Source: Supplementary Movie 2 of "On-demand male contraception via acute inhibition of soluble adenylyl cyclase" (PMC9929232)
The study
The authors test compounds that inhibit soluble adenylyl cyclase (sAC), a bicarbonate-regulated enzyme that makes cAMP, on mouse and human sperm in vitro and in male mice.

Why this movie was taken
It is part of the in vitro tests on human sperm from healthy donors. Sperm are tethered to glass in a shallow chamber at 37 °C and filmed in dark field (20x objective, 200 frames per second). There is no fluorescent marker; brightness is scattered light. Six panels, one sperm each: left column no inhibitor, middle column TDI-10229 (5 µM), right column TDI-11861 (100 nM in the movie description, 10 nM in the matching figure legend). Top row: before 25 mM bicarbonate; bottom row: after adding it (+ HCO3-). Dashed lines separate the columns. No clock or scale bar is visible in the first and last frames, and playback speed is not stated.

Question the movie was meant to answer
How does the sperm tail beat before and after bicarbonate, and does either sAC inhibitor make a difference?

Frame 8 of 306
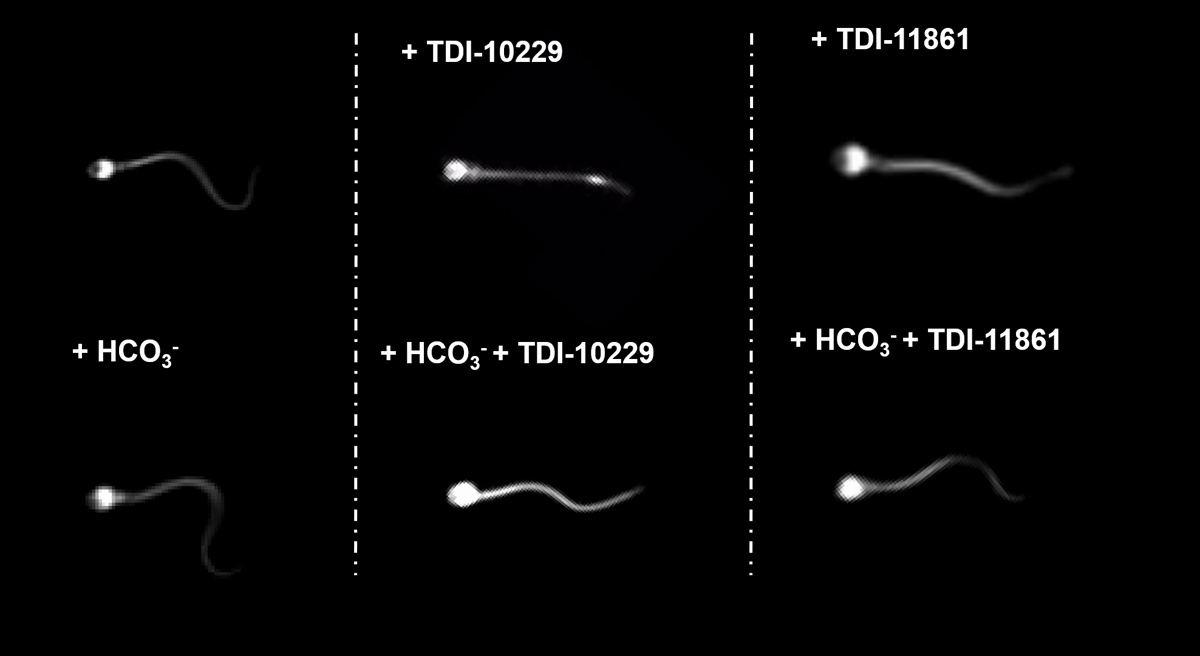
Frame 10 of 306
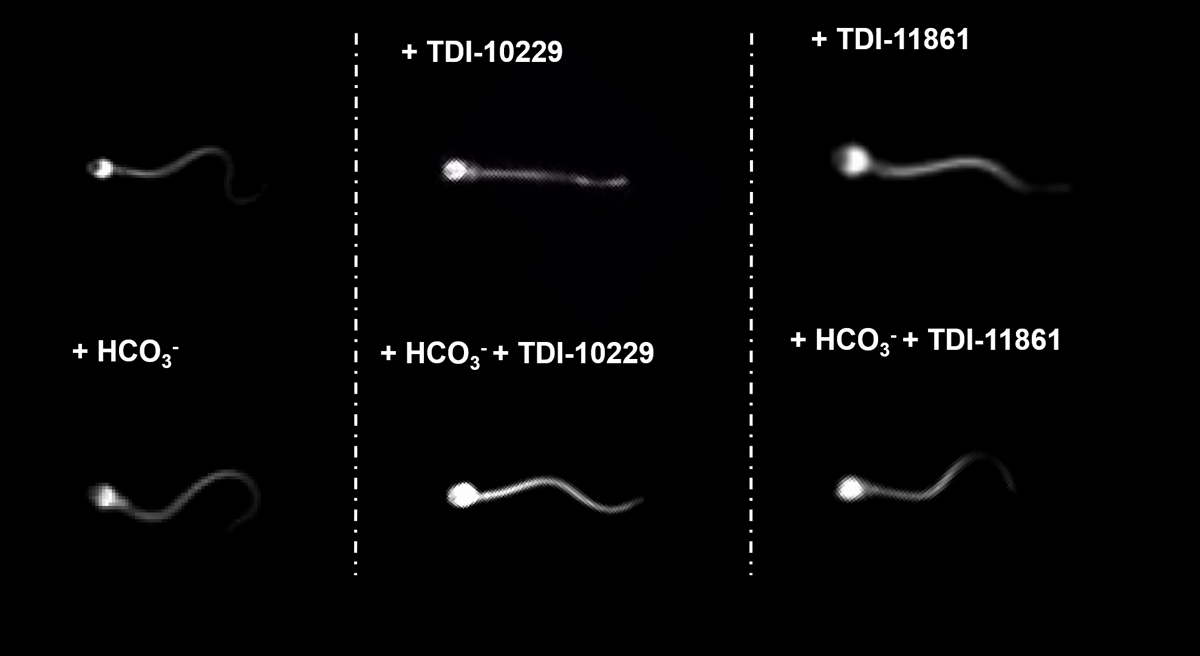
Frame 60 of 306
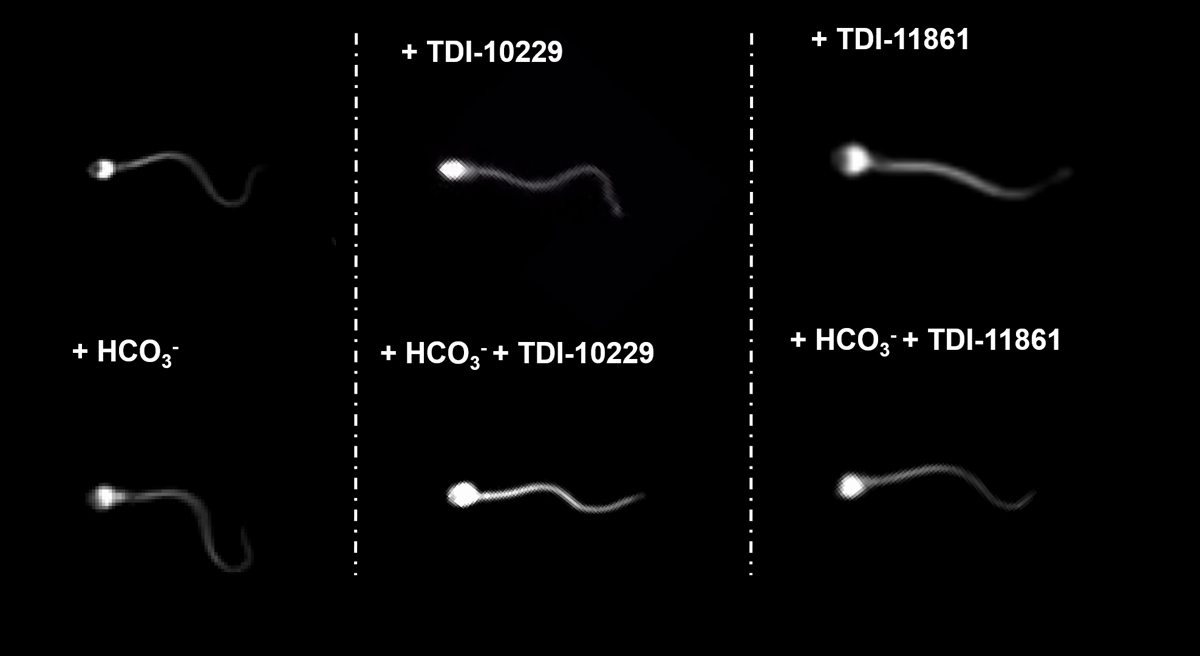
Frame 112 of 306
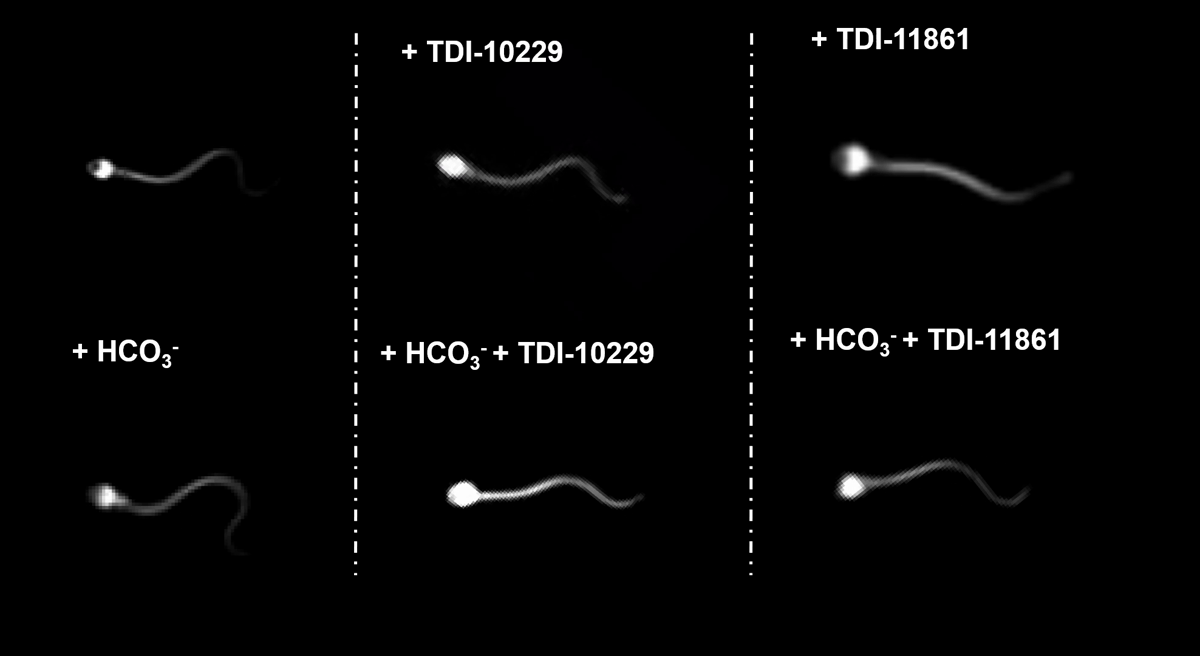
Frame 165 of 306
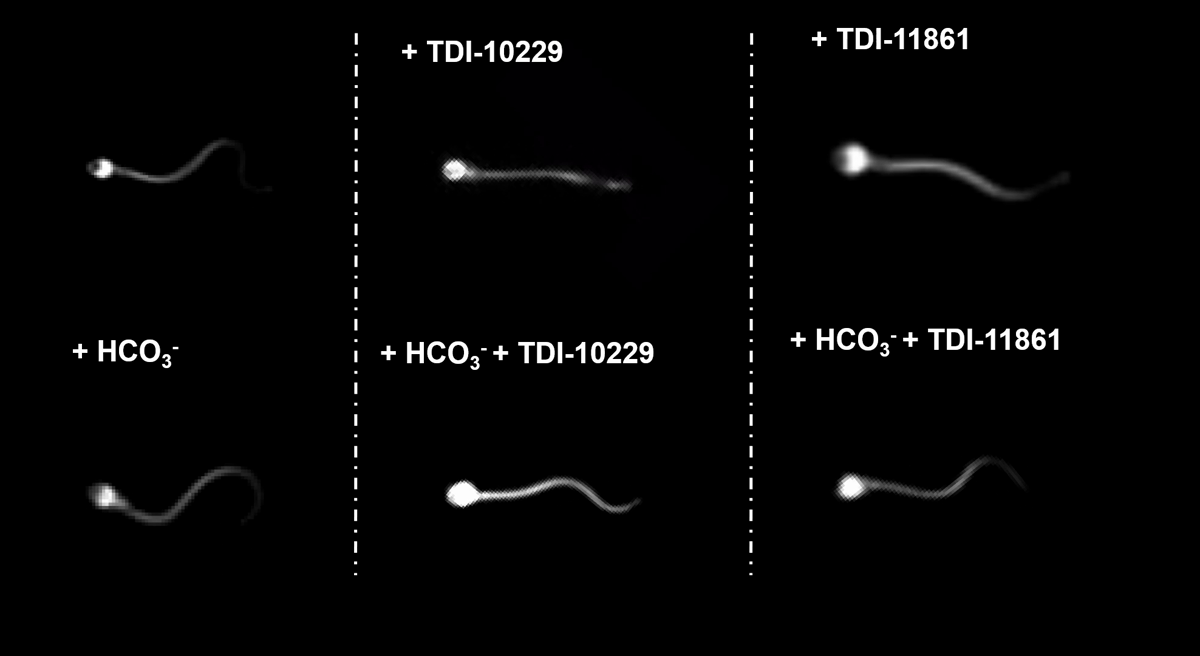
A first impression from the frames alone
Successive edge-on views alternate between a tilted and a near-axial tail, evidence for full rolling rather than rocking. The tail flattens about every 39 frames, but the flat views seem to come in two alternating kinds. Near frames 44, 131, 201 and 279 the straightened tail slopes clearly away from the head axis. Near frames 8-10, 79, 165 and 244 it lies closer to the axis, with a dimmer, narrower head. Rocking about one edge-on position should show the same view each time. A full turn should show two opposite edge-on views in alternation, as here, giving about 78 frames per turn. The alternating tilt also suggests that the tail has a standing curvature or attachment angle outside its beat plane, so it would sweep a cone as it rolls. The notes left rolling versus rocking open, and this is a discriminating cue.

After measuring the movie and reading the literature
A glued-down sperm seems to spin fully
One of six human sperm stuck to glass by the head appears to turn right round its long axis about once every eleven tail beats, because its edge-on views alternate between two kinds; a huge swing that snaps back within about one beat would look the same.

Two limits come first. Rolling cannot be seen directly, because the movie has no depth, and only 1 of 6 cells shows the pattern.

Human sperm glued to glass by the head are expected not to roll. In one panel (TDI-10229, before bicarbonate) the tail repeatedly flattens, as if turned edge-on. The question is whether the cell turns right round or rocks.

The alternation is real. In 8 of 8 flat spells the tail's mean offset switches between 2.4-8.4 and 15.7-20.6 px, and this survives all 15 analysis settings. But the tail's slope, which the reader described, separates in only 5 of 15. Nor is the head dimmer and narrower at just one kind of view: it dims at all of them, with a 3% difference and equal area. Spacing is uneven, 32-50 frames.

Is it a roll? With the beat smoothed away, the tail shape circles 3.8 turns in one direction. I first took this as decisive. It is not: rocking with a fast return, or a slow bend travelling in a fixed plane, also circles. Combined tests do better. A fixed plane is excluded because the beat's central frequency should survive, and it is only 0.18 of the main sideband. Of 2,112 rocking models, 36 match everything, and all of them swing at least 240 degrees and snap back within 4-8 frames, about a beat or less. Ordinary rocking is therefore excluded, under a model with rigid mean shape and planar beat. A snap-back is not excluded, but steady rolling is simpler. I put rolling at 0.85. The slow bend also shifts phase by about 126 degrees along the tail, which fits a standing three-dimensional curve if the cell rolls. A swept cone is inference.

The other five cells do not wind consistently: their ratios stay at or below 0.39. In mouse Movie 1, one of six cells gave 1.9 turns at a high ratio, in subsampled data, so I do not claim absence there. The drug's role is untested.

The paper reports beat frequency and a 50 ms overlay, not rolling. One-way rolling with non-planar tails is known in free human sperm (PMC8249298), and rolling is known in trapped ones (PMC9790903). What remains new is small: an apparent exception, in one cell, to the SpermQ statement that head-tethered sperm cannot roll. In this cell the highest spectral peak sits about 9% below the inferred beat. Nothing here shows that the paper's averages are affected.

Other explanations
1. Large swing (at least 240 degrees) with a snap-back in about one beat: 36 of 2,112 models survive every measure. For: indistinguishable in these data. Against: no known mechanism I can cite, and none of the flat views needs it. 0.08.
2. Symmetric or moderate rocking: no surviving model swings less than 240 degrees or returns in more than 5% of the cycle. Rests on a rigid-shape model with a planar beat. 0.03.
3. Fixed beat plane with a slow travelling bend: reproduces winding and edge alternation, but leaves the beat carrier at 1.0 against 0.18 observed. 0.02.
4. Resampling or loop artefact: duplicates and seam are real, but the pattern spans distinct frames. 0.02.
5. Cause by TDI-10229: untested; one cell, and 0 of 1 cell with the same drug plus bicarbonate shows it.

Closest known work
Nearest: PMC8249298 (opened). Free human sperm in 3D holography always roll one way, with non-planar homochiral tails; it separates rolling from wobbling and warns that projection mixes roll into the beat spectrum. Same: one-way roll, 3D tail, spectral mixing. Differs: free cells, real depth.
PMC9790903 (opened): human sperm in an optical trap roll right-handedly; some pause, and stuck cells swing. It reports Schiffer 2020 (not opened; not found in searches 27 and 33) for full 360-degree rolls in a trap. Differs: trap, not glass.
PMC6357160, SpermQ (opened): dark-field head brightness measures roll; free cell 9 Hz roll, 27 Hz beat; says head-tethered sperm are not able to roll.
PMC5680276 (opened): tethers human sperm to prevent rolling.
PMC11809349 (opened): simulated spinning with asymmetric mean tail shape.
PMC10729817 (opened): conserved roll direction in free human sperm.
Left as new: only that 1 of 6 glass-tethered cells in a beat-frequency assay appears to roll.

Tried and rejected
Winding as stand-alone proof of rolling: withdrawn, since asymmetric rocking and a fixed-plane bend also wind. Earlier claim that four rocking simulations ruled out rocking: too narrow. Beat phase in the simulations of checks was set by guess; checks use the measured flattening phase. Tail slope as the alternating marker: not robust. Head width and brightness as A/B markers: rejected. Phase-randomised null: weak and not a test of rocking. Absolute rates and handedness: not recoverable. Mouse Movie 1: inconclusive. Wrong crops for the lower panels failed or gave few columns; redone.

